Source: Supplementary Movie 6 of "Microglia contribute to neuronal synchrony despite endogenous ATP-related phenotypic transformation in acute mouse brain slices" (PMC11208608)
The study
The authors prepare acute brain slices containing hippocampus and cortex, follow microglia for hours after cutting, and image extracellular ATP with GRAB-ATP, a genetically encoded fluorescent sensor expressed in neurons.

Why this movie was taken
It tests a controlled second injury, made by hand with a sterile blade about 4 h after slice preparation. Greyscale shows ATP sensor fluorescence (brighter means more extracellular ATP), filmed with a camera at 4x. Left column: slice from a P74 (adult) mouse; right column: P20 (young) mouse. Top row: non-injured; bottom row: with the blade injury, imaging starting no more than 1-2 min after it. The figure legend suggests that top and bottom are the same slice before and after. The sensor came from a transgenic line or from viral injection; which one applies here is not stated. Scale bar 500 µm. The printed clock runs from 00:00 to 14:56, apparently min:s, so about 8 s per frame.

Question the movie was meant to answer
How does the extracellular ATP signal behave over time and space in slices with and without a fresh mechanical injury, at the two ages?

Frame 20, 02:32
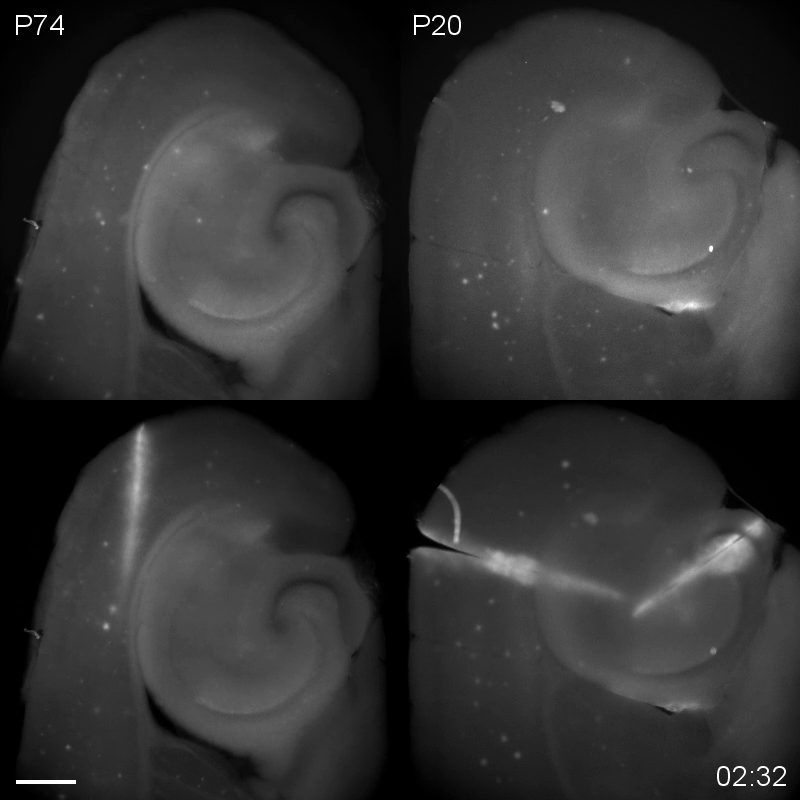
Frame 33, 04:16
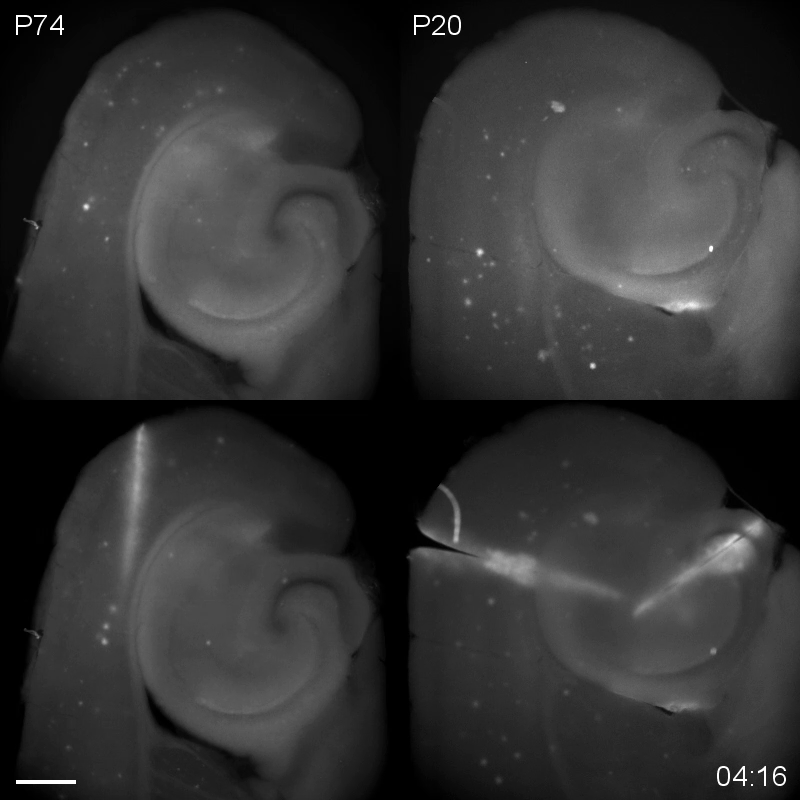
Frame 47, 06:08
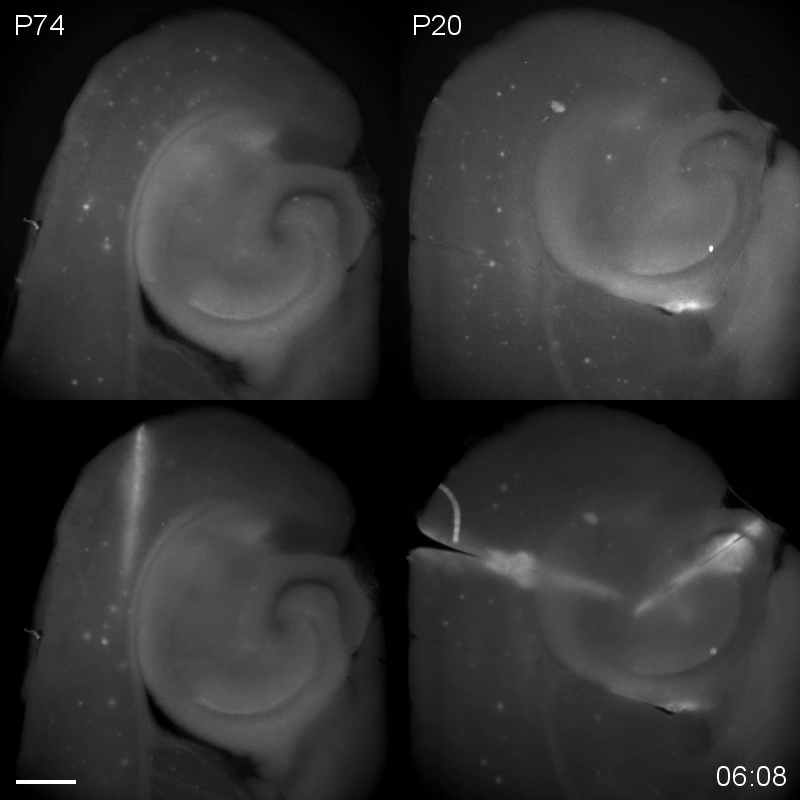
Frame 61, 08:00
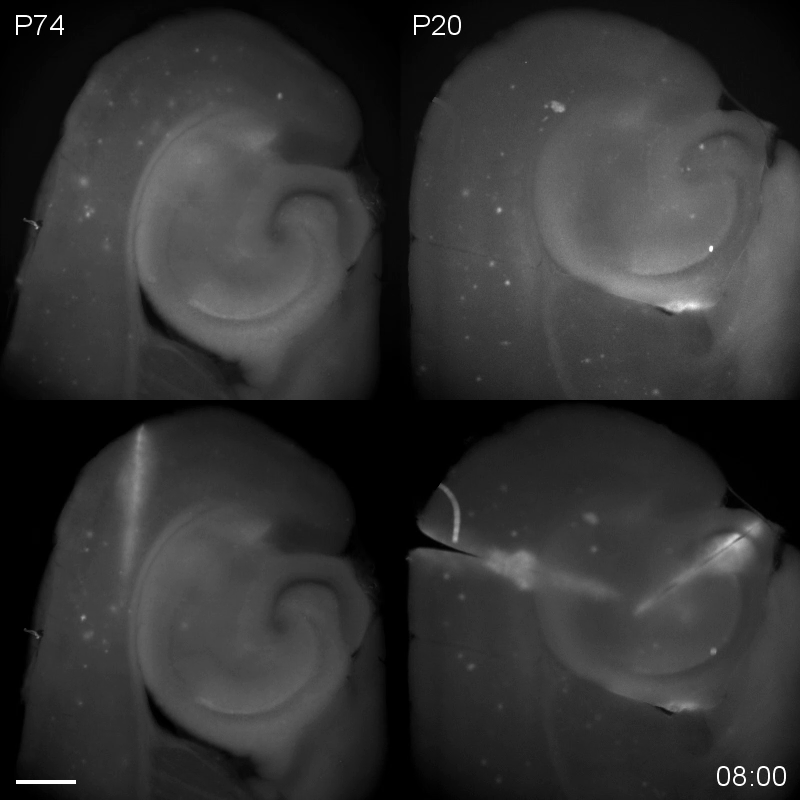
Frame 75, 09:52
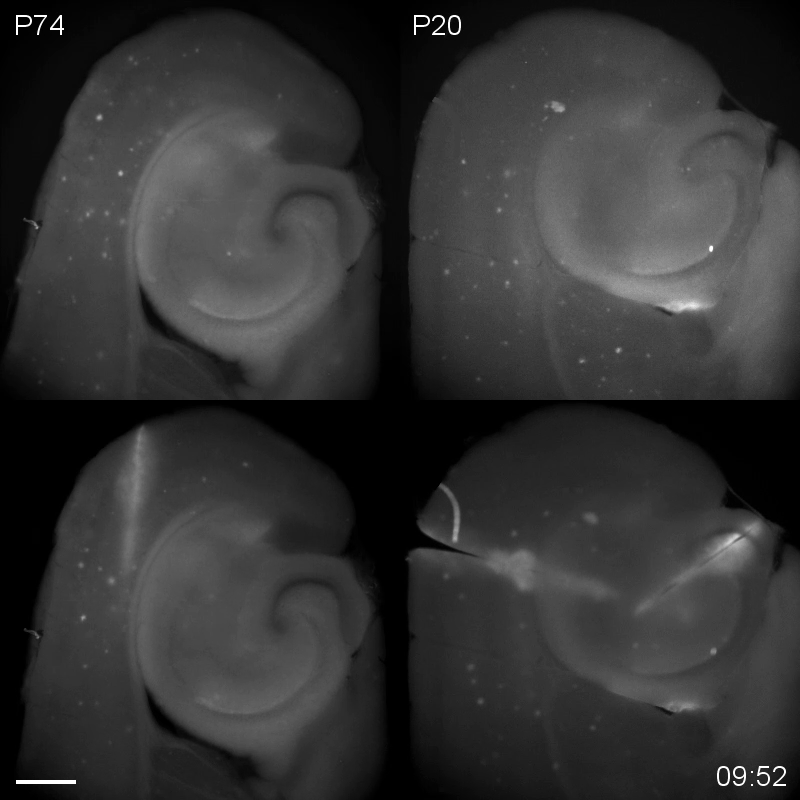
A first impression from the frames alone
Wound signal grows sideways at one tissue boundary while the rest of the cut fades. Seen: the band at the cortex-hippocampus border turns from a strip into an hourglass with lobes at right angles to the cut. It ends about 100 µm wider on one side while its core dims. Neighbouring stretches of the same cut do not grow such lobes. Inference: the front is far slower than free ATP diffusion and sits at a boundary, so it may reflect delayed failure of cells or axons beside the cut, tract-guided spread along white matter, or low nucleotidase activity there. Local swelling is an alternative.

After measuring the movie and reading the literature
One stretch of a brain cut keeps growing
After a blade cut in one young mouse brain slice, the ATP signal fades along nearly all of the cut, but at one stretch in deep cortex beside the hippocampus a sharp-edged bright zone creeps outward on both sides for about a quarter of an hour, partly in small sudden bursts.

The cause is untested. No binding-dead sensor, death dye, blocker or second cut through the same place exists in this material, and what follows is one site in one slice.

A cut through living brain tissue spills ATP, and here the signal fades along nearly all of it. One stretch of the first cut in the young slice, where it nears the hippocampus, does the opposite: lobes grow on both sides while the centre dims. A scan of every 42 µm step found lasting brightening in 7 of 62 flank bins, all in that stretch of about 200 µm. The second cut in the same slice gave 0 of 54, the adult cut 1 of 48 and two transient, and a control line 0 of 62.

The growth is real. Dark tissue gains about 30 grey levels while matched points lose 6-13. Width rises from about 205 to about 365 µm by half-maximum, but by fixed threshold only 43-65 µm per side, at 3-5 µm per minute. The edge stays sharp and moves partly in bursts. Bursts are about five times as frequent as in ordinary cortex, though a fixed threshold favours bright areas. Neighbouring tissue moves no more than a pixel, so swelling is unlikely; bulging out of the plane is not excluded.

Some results go against my first reading. The lobes lie on the cortical side of the border, at a depth that is brighter after injury. Before injury, however, brightness rises smoothly there with no distinct band, and the same depth away from the cut is quiet. With one crossing, a layer effect cannot be told from a crushed or deeper stretch of the cut. Another far stretch also keeps 69% of its signal, so retention alone is not special.

My leading reading remains continuing release by tissue beside the cut, patch after patch. Dying cells, astrocytes and axons are not separated.

The paper prints this slice at four times in Supplementary Fig. 4a and again in its review file, where the lobes can be seen, but plots only a box on the fading core. Its text speaks of continuous decay. The nearest result I opened is an ATP wave in live cortex at about 2 mm per minute, several hundred times faster. A cited study of injury-related astrocyte ATP events could not be opened. What is left as new is a slow, local, stepwise enlargement, seen once.

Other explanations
1. Slow spread of cell damage or lysis from an unevenly deep or crushed stretch of the cut (about 22%). For: this stretch starts among the brightest; growth is slow and sharp. Against: no death marker; the second cut was also bright and did not grow by the scan.

2. Passive spread with higher sensor level or lower ATP breakdown there (about 13%). For: integrated signal largely retained; post-injury resting brightness higher. Against: the front does not broaden, jumps occur, flanks end slightly above the core; the flank excess of 3 levels is small.

3. Swelling, extrusion or refocus (about 10%). For: arc and edge drift 2.5-3 px; hippocampal edge slope falls from 2.8 to 2.3. Against: tissue beside the lobes moves 0-1 px while the front travels 5-13 px; bursts stay in place. Motion inside the lobe and out-of-plane bulging could not be measured.

4. Non-ATP change such as pH, ADP or autofluorescence (about 5%): untested.

Tract-guided spread: not supported, lobes lie on the cortical side of the edge, but thin white matter is not resolved. Spreading depolarization: excluded by speed.

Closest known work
Nearest opened: PMC7398694, an ATP wave in live cortex after electrical stimulation. Same: sharp advancing extracellular ATP front, thought to be active release. Differs: about 2 mm/min, concentric, about 2 min long; several hundred times faster. Left as new: a wound-edge zone moving 3-5 µm/min at one stretch only.

PMC11208608 (source, opened): same slice pictured; flashes, surges and decay reported, no front.

PMC5640625 (opened): mechanically triggered astrocyte calcium waves in culture, 9-23 µm/s; more than 100 times faster.

PMC10830686 (review, opened): cites Chen et al. 2022 on astrocyte ATP events encoding injury information. My search did not find that paper, so overlap with clustered wound-side events is unknown.

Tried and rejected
Fading-width illusion: rejected by absolute brightening. Pixel saturation: none in frame 1. Swelling: not favoured, not excluded; tracking inside and just below the lobe failed, and one patch above the lobe gave an unreliable match, corr 0.47. Layer match before injury: came out against a distinct band, so my layer claim is narrowed. General delayed growth at wounds: weakened, 0 of 54 on the second P20 cut and 1 of 48 (plus 2 transient) at P74; earlier single points had suggested more (P74 66 to 85 and 63 to 76; second-cut rim 87 to 101). Ten literature searches gave no slow local ATP front; that is a limited search.

